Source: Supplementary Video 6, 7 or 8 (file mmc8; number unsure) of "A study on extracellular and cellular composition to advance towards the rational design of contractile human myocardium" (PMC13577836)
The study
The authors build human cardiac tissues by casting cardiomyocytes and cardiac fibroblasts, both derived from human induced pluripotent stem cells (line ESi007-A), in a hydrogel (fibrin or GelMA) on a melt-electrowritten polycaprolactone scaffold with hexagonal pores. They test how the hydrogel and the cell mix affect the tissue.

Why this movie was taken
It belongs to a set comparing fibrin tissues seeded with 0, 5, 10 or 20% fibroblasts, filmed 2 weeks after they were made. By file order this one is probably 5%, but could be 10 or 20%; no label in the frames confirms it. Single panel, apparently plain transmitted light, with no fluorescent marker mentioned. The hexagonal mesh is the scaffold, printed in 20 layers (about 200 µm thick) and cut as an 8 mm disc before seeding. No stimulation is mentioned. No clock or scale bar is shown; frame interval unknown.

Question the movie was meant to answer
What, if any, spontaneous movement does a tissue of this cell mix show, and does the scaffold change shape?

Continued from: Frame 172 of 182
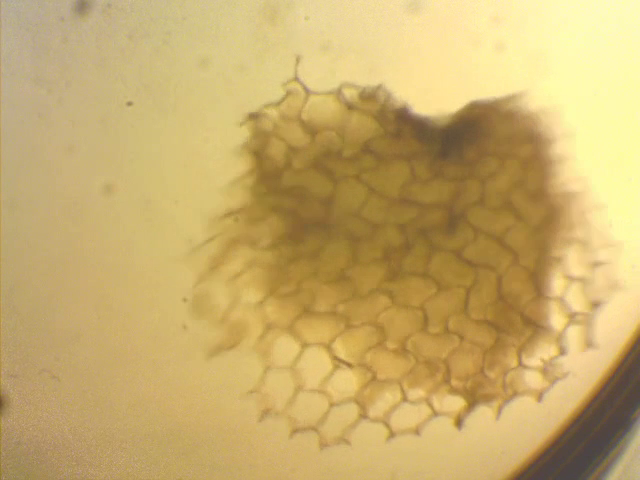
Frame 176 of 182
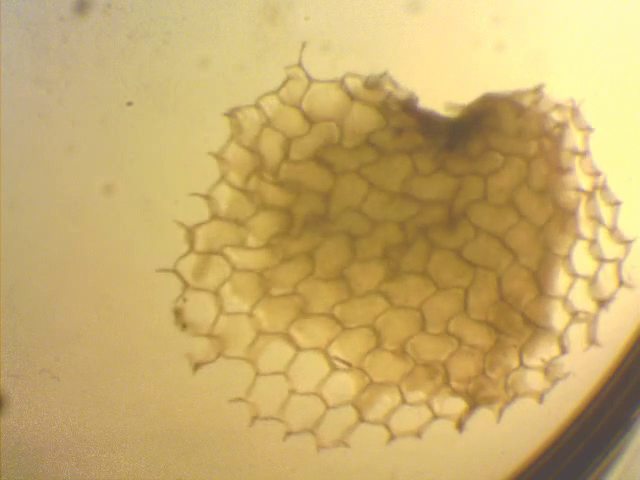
The cardiomyocytes complete most of their sixth relaxation, and the scaffold reopens almost to its resting shape. After a repeat of frame 172, the disc regains most of a further tenth of its width in one step at frame 174; by frame 176, after another repeat, it has crept out only 1–2% more and the struts have sharpened. This fast-then-slow course resembles the first relaxation. Most cross-bridges have probably let go, leaving viscous fibrin and surrounding fluid to slow the final recoil of the bent polycaprolactone.

The thinner flank's stacked pores separate into a fan of hexagons, and the notched margin lifts, so tension falls along both axes. Beyond the sharp border the rim unfolds, while the muscle border itself moves out by only about 3% of the disc's width, again pointing to unrolling. Rim pores near the notch remain narrow, as they did late in the fourth relaxation, so some unrolling may remain. The mesh shows no obvious yielding after six beats.

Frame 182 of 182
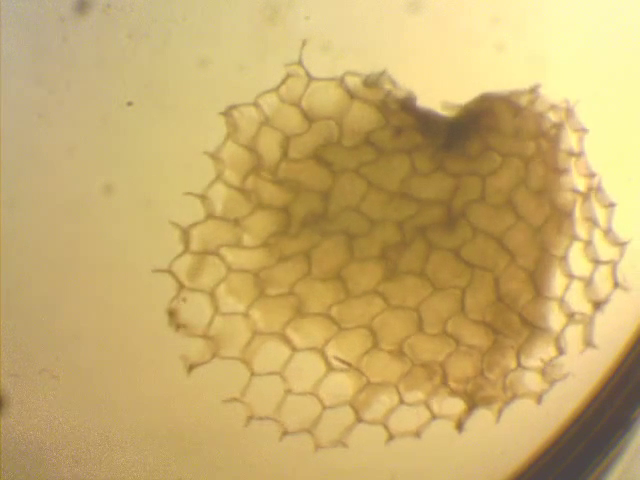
The cardiomyocytes are at rest after their sixth beat, and no seventh has begun when the recording ends. The disc keeps its open width, and its struts stay sharp. The thinner flank creeps outward by about 1% of that width while the opposite rim eases inward by a similar amount; the muscle between them and the restrained lower margin move less. This slow drift, seen in earlier pauses, probably reflects viscous settling of fibrin and fluid rather than active shortening.

Rim pores near the notch do not widen further, so their narrowness is probably part of the resting shape rather than unfinished unrolling, as I suggested earlier.

Overall, this cell mix beats repeatedly, apparently unprompted, and reversibly bends and rolls its polycaprolactone scaffold, with no obvious loss of contraction or recoil. The persistent notch and skewed pores fit lasting compaction. This movie alone cannot establish beat rate, force or the fibroblasts' contribution.

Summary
This engineered human heart muscle beats by itself. Probably, pacemaker-like cardiomyocytes fire, gap junctions spread the excitation, calcium drives myosin, and fibrin passes the force to the polycaprolactone mesh. Neither electrical activity nor calcium was imaged.

Six contractions begin by about frames 4, 46, 76, 116, 136 and 162; real times are unknown. In each, the bare rim beyond the sharp border moves visibly first, then both flanks pull inward within a few frames, narrowing the disc by roughly 22–26%, partly by rolling. Bare mesh folds behind the sharp-bordered flank and pores on the thinner flank stack (frame 166). How long the peak lasts is unclear, because its stillest stretches are repeated images; where distinct images exist, the sharp border already eases while the thinner flank still draws in. The strained mesh then recoils quickly and creeps open, as calcium probably falls (frames 20–24, 54–56, 90–96, 124–128, 142–146, 172–176). The tissue rests open between beats and at the end (frame 182).

The notch and skewed pores were present at frame 1 and persist, so they probably reflect earlier compaction by fibroblasts and cardiomyocytes, separate from the beat.

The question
The tissue shows repeated, abrupt, nearly tissue-wide contractions, and the scaffold changes shape with each one: it narrows, bends and rolls, then regains nearly its open outline. For this tissue the movie answers clearly. Compare open frames 1 and 182 with contracted frame 166; onsets at 46, 116 and 136 and relaxations at 20–24, 54–56 and 172–176 show the cycle. "Spontaneous" rests on no stimulation being mentioned. The answer is partial for the wider comparison. Three other whole-disc movies of the paper also show repeated contraction and recovery, one of them folding one edge strongly and another mainly drawing in one side, but none carries a label for its mix. In other engineered heart tissues, adding iPSC-derived fibroblasts increased compaction and contraction amplitude and slowed beating (PMC10828555); this movie cannot test that. Repeated frames, no clock and out-of-plane rolling prevent measurement of rate, force or true shortening.

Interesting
1. The tissue swings on its restrained lower margin: between frames 1 and 182 its notched side shifts about a tenth of the disc's width toward the sharp-bordered flank. It advances by roughly 1.5–2% with each beat and slips back only slightly during rests, while the lower margin hardly moves. Uneven muscle and asymmetric friction may make beating a ratchet. The stepwise shift is clear, the cause uncertain. Test by tracking before and after blocking myosin with mavacamten, or by freeing the margin.

2. The flanks roll, suggesting muscle concentrated on one face. Rolling is fairly certain, its cause moderately so. Test with side-view imaging and troponin-stained cross-sections.

3. The fifth and sixth beats follow after only about 20 and 26 frames, against 30–42 before, yet narrow the disc similarly. This could be an early beat from a competing pacemaker or a quickening rhythm, with calcium stores recovering quickly. Confidence is low because recording is uneven. Test with timestamped calcium or voltage mapping and paced early beats, comparing fibroblast fractions.

